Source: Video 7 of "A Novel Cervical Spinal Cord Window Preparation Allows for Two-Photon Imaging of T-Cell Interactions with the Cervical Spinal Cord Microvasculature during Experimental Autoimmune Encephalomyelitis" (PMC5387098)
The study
The authors develop a surgical window over the neck (cervical) spinal cord of living, anaesthetised, ventilated mice, and use two-photon microscopy to watch immune cells and blood vessels there during experimental autoimmune encephalomyelitis (EAE), a mouse model of multiple sclerosis.

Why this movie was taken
It is one of several example recordings showing what the window makes visible. The host is a C57BL/6 mouse at EAE onset. In vitro activated CD4+ T cells from 2D2-GFP mice (receptor specific for the myelin antigen MOG; green) were injected through a carotid catheter before imaging. Red/orange is Alexa Fluor 594 anti-endoglin antibody, which labels the endothelium of blood vessels; the vessels filmed are post-capillary venules. Single panel: 300 × 300 µm field, 14 z-planes 4 µm apart, 60–112 µm deep. 44 frames, about 21 s apart, for 15 min. Scale bar 40 µm.

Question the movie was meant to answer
How do the transferred T cells behave at and around the vessel walls over time, and where are they relative to the vessels?

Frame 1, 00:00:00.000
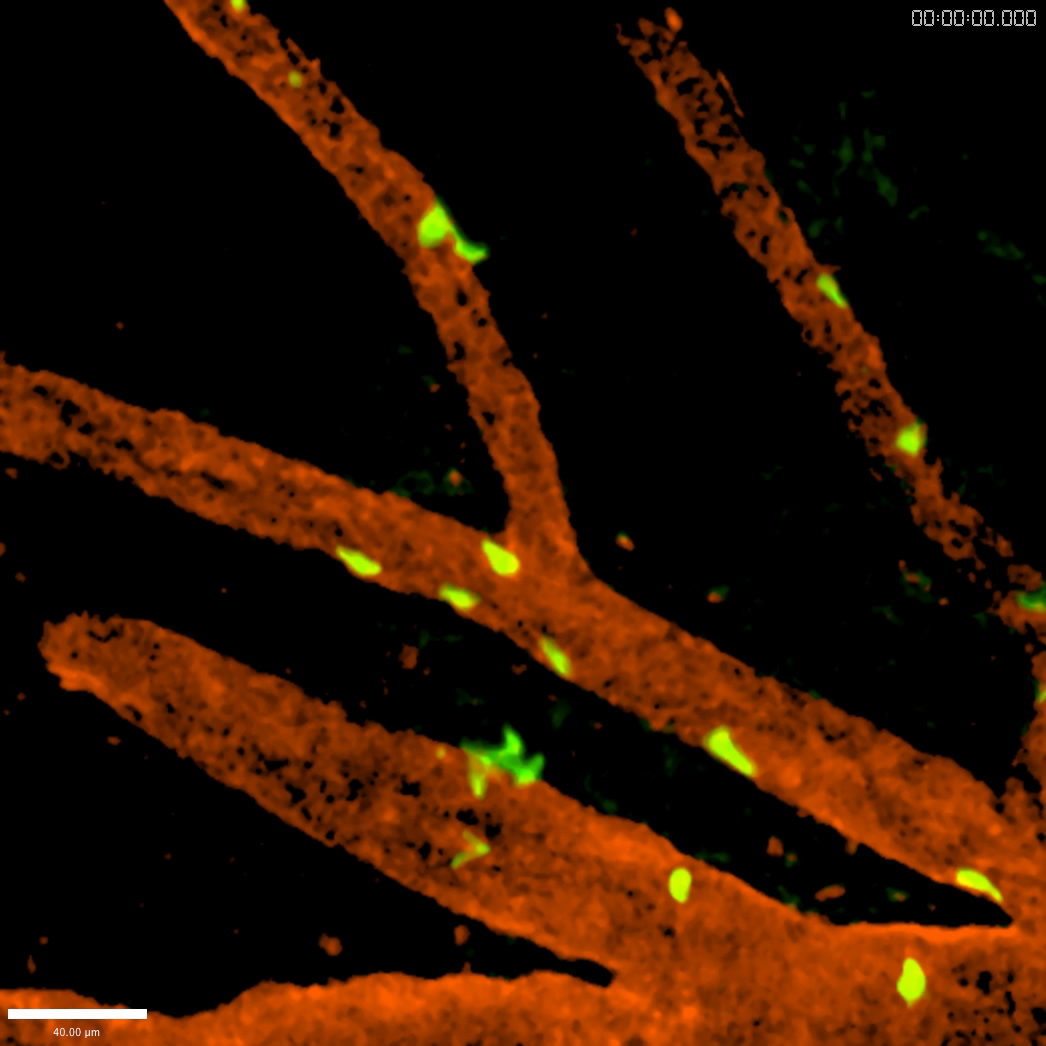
Post-capillary venules, the main gateway for T cells into the inflamed spinal cord, drain here into a larger vessel, their endothelium outlined by anti-endoglin. Normally this blood-brain-barrier endothelium lets few T cells in. In EAE, as other work shows, it raises ICAM-1 and VCAM-1, so activated T cells can be captured through α4-integrins, arrest, crawl using LFA-1 and finally cross the wall. The recording asks which of these steps the MOG-specific 2D2-GFP cells are taking.

At disease onset, about a dozen T cells already lie along the venules. They are probably arrested on the luminal surface, since cells carried freely by blood would hardly be captured as sharp bodies in a slow z-stack. Several are elongated along the vessel, many near its edge, a shape that suggests polarised crawling, while two in the broad lower vessels are rounder and may be less spread. Because depth is probably collapsed in this view, overlap with endoglin cannot by itself prove that a cell is inside.

Two sites hint at cells beyond the endothelium: a GFP-positive process reaching past the wall of the upper venule, and an irregular, branched cell or cluster flanking the lower one. The latter could be perivascular T cells or a phagocyte holding GFP. Motion must decide.

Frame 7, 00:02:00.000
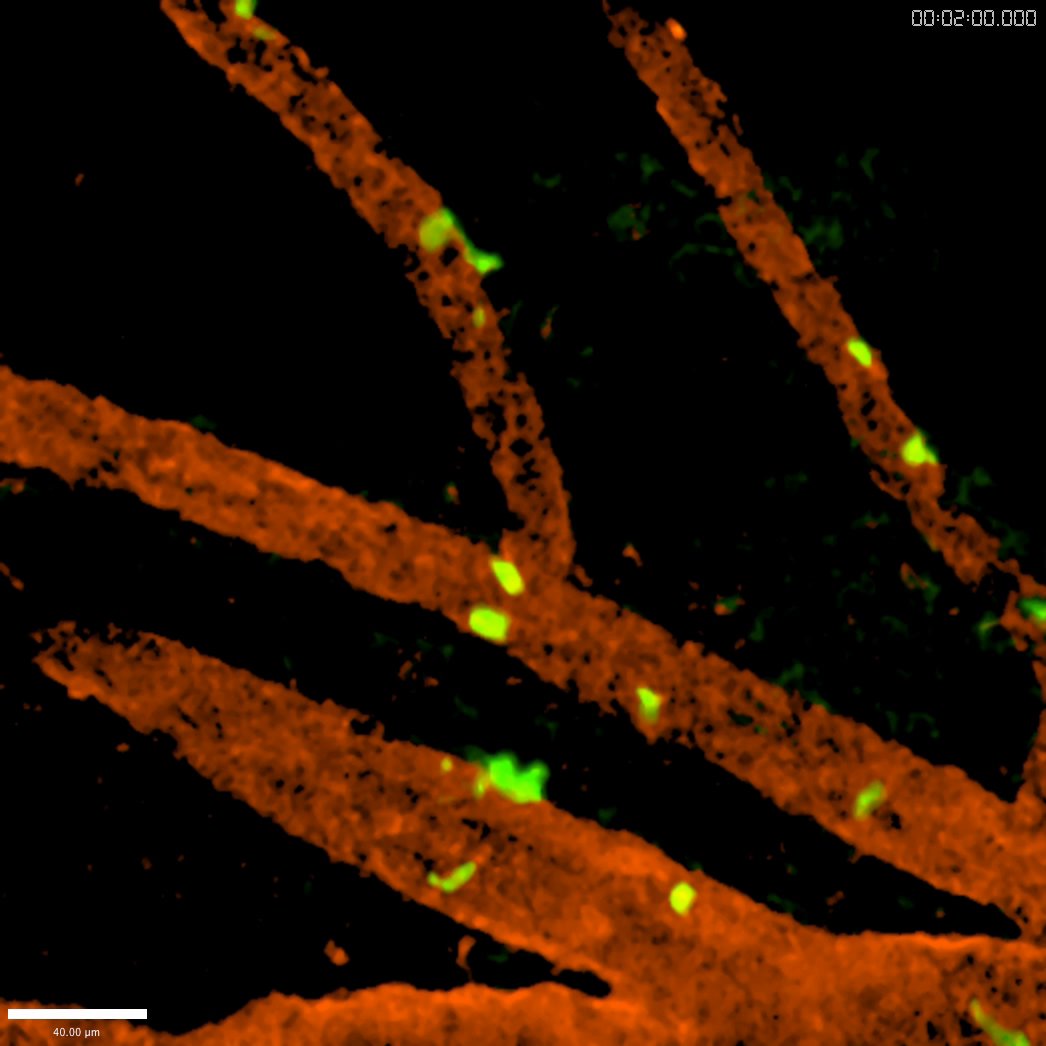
T cells along the same endothelium are now doing different things, so the earlier "probably arrested" was too broad: many are crawling. In the central venule, three cells travel about 27-40 µm in two minutes (roughly 13-20 µm/min), while one at the branch point and one on the lower edge barely move beyond tissue drift. A trailing crawler speeds up and meets the edge cell, so they now look like one body.

These speeds suit LFA-1-dependent crawling; rolling would be far faster. Crawlers here head toward the larger vessel, probably with the blood flow, although flow itself is not visible. In other spinal cord recordings during EAE, T cells crawled equally well with and against flow (PMC6970977), so heading alone does not show which way blood runs. One rounded cell in the large vessel stretches out and migrates to the field edge; the other stays put.

The branched cell beside the lower venule stays in place while drawing in its arms, so it is a live cell probing locally. The upper venule cell likewise keeps its outward process without advancing, and from 01:20 a small GFP spot shows just below it along the wall. No crossing is evident yet.

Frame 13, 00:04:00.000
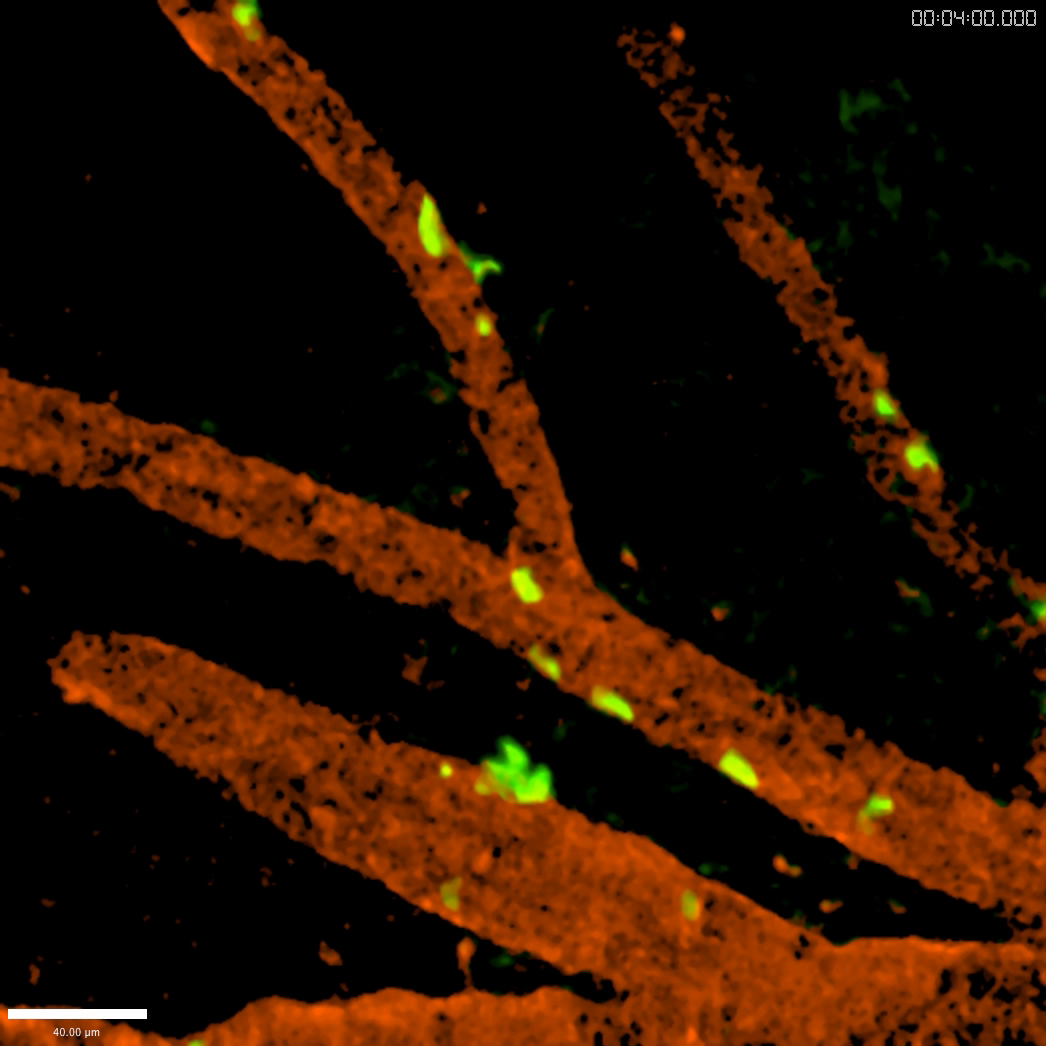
The crawling T cells show that arrest here is a temporary state. The fused body on the lower edge of the central venule stretches, then resolves into two elongated cells strung along the wall. One covers about 40 µm in two minutes and the other about 20 µm, so the edge cell I called nearly stationary has started moving, though I cannot tell which is which. The crawler ahead keeps about 16 µm/min, all in the same direction, while the foremost one now stalls, changing shape in place. Such stop-and-go fits integrin bonds being made and released locally, perhaps as cells sample chemokine or exit sites.

In the right-hand venule, a slower crawler (about 8 µm/min) closes on a stationary neighbour. The cell that had stretched in the large vessel leaves the field by 03:00. A different, rod-shaped cell over the lower venule shortens and sends out short lobes while hardly advancing, as a T cell probing the wall would; its rounded neighbour dims in place.

In the upper venule, the body elongates along the wall while the outer piece stays put, joined faintly if at all, so these may be two cells. The branched perivascular-looking cell re-extends its arms without leaving. No crossing is visible.

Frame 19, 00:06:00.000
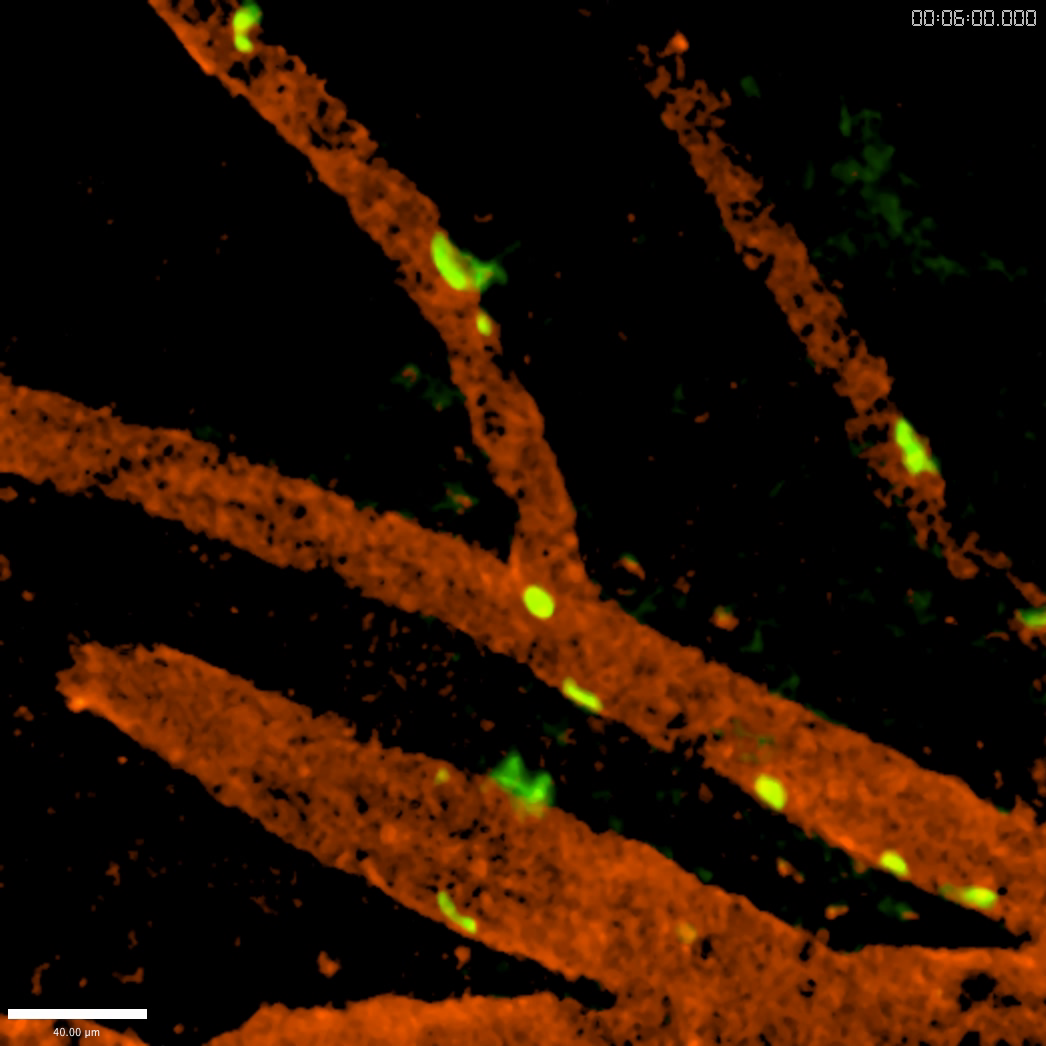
The T cells on the central venule have sped up without leaving the endothelium. After allowing for tissue drift, the two middle crawlers each cover about 50 µm (near 25 µm/min). The foremost cell ends its stall, bending into a crescent toward the lower edge and then running about 35 µm along it. Its stop was therefore a pause rather than commitment to cross. The last cell in the file manages only about 10 µm and the branch-point cell stays anchored, so local adhesion or each cell's integrin activity, not flow alone, probably sets the pace.

In the right-hand venule, the slow crawler reaches its stationary neighbour and the two form one elongated body, which then holds its place. At 05:00 a large, bright T cell comes into view in the lowest vessel, then slips partly beyond the field edge, so whether it was captured there or crawled in is unknown.

In the upper venule, the bright body slides about 9 µm along the wall and joins the outer piece. This could be one cell with a protrusion through the wall, or a luminal cell passing a perivascular one. The body has not shifted outward, so diapedesis remains unproven. The branched perivascular-looking cell keeps remodelling in place.

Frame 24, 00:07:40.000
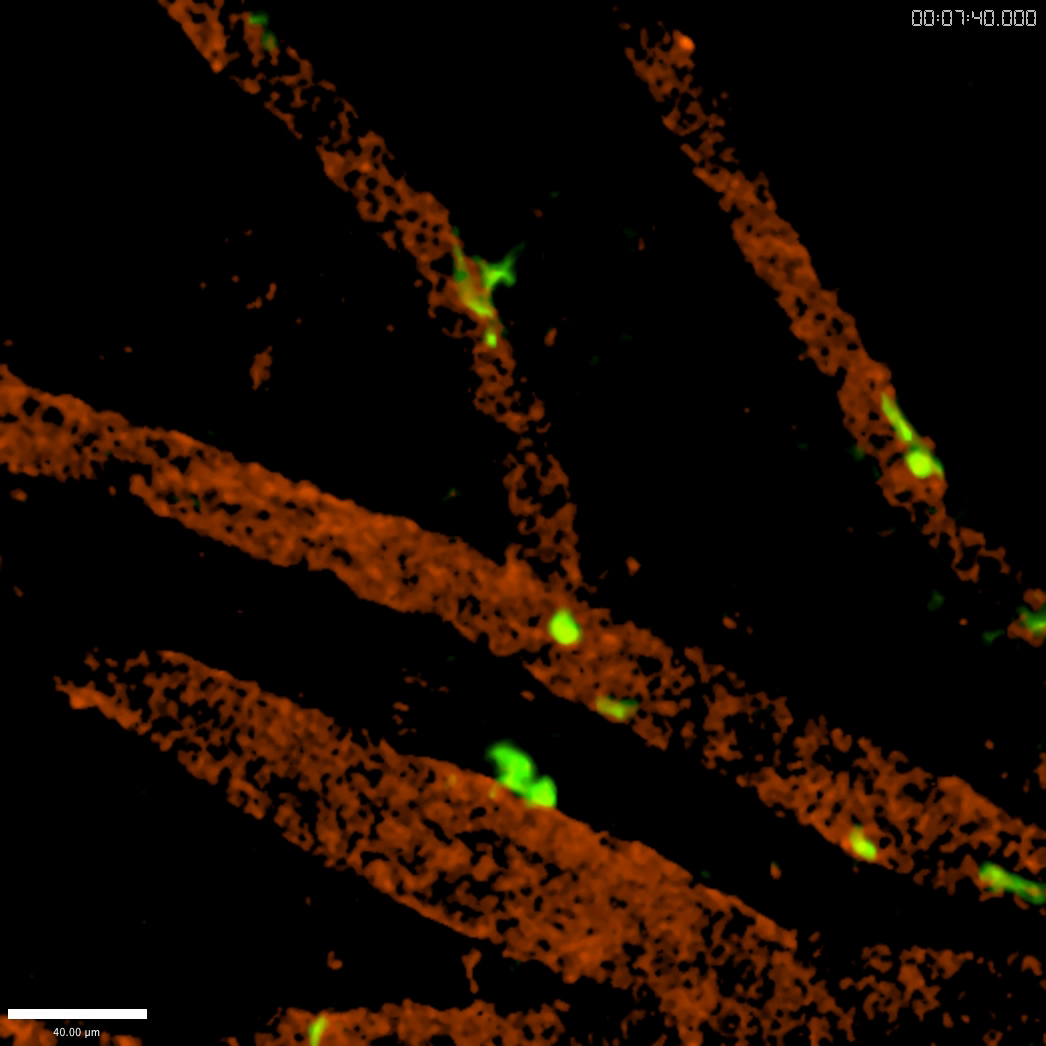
The last anchored T cell in the central venule is letting go. The branch-point cell, rounded and nearly still until now, creeps about 9 µm downstream of its old position, roughly matched by the cell trailing the file. Firm arrest therefore looks reversible, as integrin bonds loosen enough to permit crawling. The middle crawler holds about 17 µm/min along the lower edge. The two leaders reach the field edge, where they can no longer be told apart. In the lowest vessel, the T cell glimpsed at 05:00 is back in view and moves slowly toward the junction, at about 6 µm/min.

In the upper venule, the bright body thins and slides along the wall to meet a small GFP spot, while the branched outer piece stays put. This favours a luminal cell passing a separate perivascular one, though a cell straddling the wall is not excluded. The cell beside the lower venule pulls in its arms into two compact lobes without leaving.

Both remaining cells in the broad lower venule disappear, the crescent one after 06:40 and its rounded neighbour after 07:00, the latter having crept several micrometres first. Each had already blinked in and out between stacks, and endoglin drops sharply from 07:20, so loss of focus is as likely as detachment.

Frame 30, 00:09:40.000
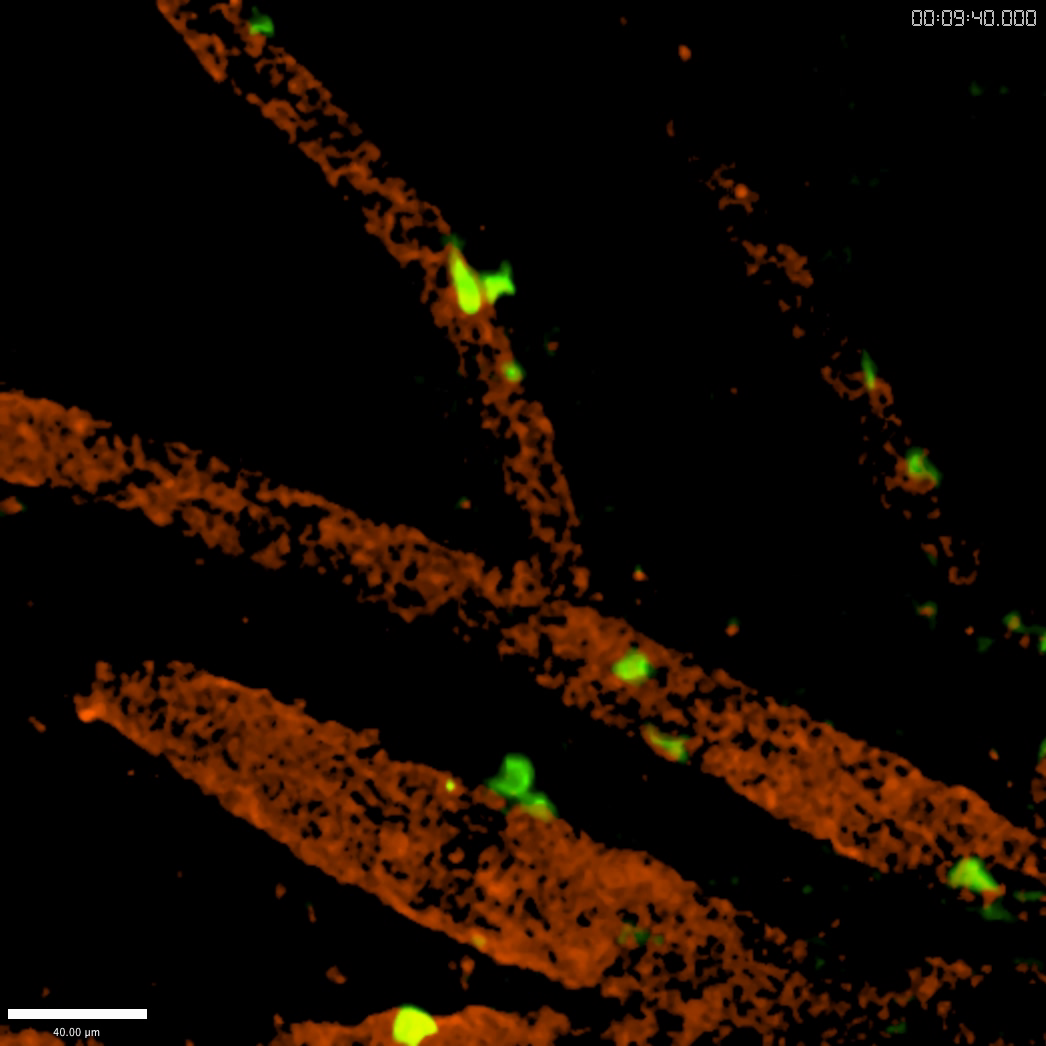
T cells continue to crawl, and the branch-point cell is now fully released: it has travelled about 20 µm along the central venule in two minutes, slightly farther than the cell on the lower edge, which it still follows. A cell can evidently switch from firm arrest to crawling within minutes. Near the field edge a GFP cell, probably one of the leaders, turns back about 10 µm while the middle crawler advances nearly 30 µm to meet it; the two then slow and overlap. So even the file on this wall is not simply carried one way.

In the right-hand venule, the merged body I described is really two cells. One stays put while its thin partner backs away about 15 µm, opposite to the earlier approach. Such reversals point to active motility, probably integrin-based, rather than passive drag by blood. The cell in the lowest vessel advances nearly 30 µm, if it is the same cell.

In the upper venule, the small GFP spot creeps down the wall, but the bright body shortens and stays against the outer piece. This weakens my "passing" reading: a cell straddling the wall, or a luminal cell docked beside a perivascular one, both remain possible. The perivascular-looking cell reshapes in place.

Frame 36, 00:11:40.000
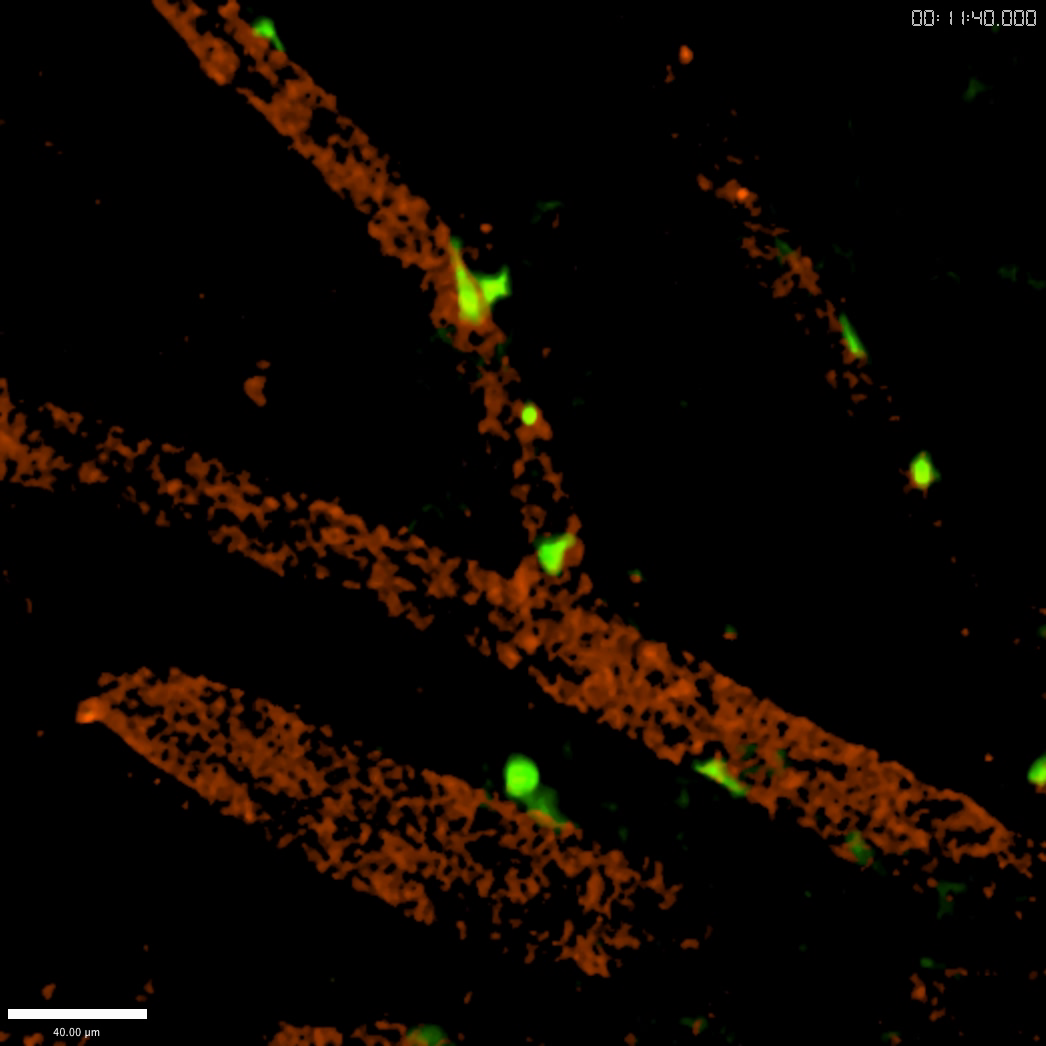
The inflamed endothelium probably captures another T cell. A bright, rounded 2D2-GFP cell appears near the mouth of the upper venule at 10:20, within one 20-second step, with no matching cell upstream beforehand. It then holds its place for over a minute while becoming angular. This fits recruitment from blood into firm arrest, followed by spreading and polarisation; known α4-integrin–VCAM-1 binding could supply the adhesion. Endoglin signal rebounds in the same stack, however, so entry from another depth is not excluded.

The released branch-point cell crawls about 11 µm in 80 seconds, then vanishes between neighbouring frames while the edge cell nearby stays visible. Detachment into blood is possible but not proven, so crawling may end in loss rather than crossing. The edge cell continues at about 9 µm/min. Near the field edge, the overlapping body moves about 12 µm back along the wall by 10:20, then fades as endoglin there fades too.

In the right-hand venule, the thin cell moves about 13 µm farther from its stationary partner, so its reversal is sustained. The upper venule's paired bodies remain in contact without net transfer outward, and the perivascular-looking cell rounds one lobe in place. No crossing is evident.

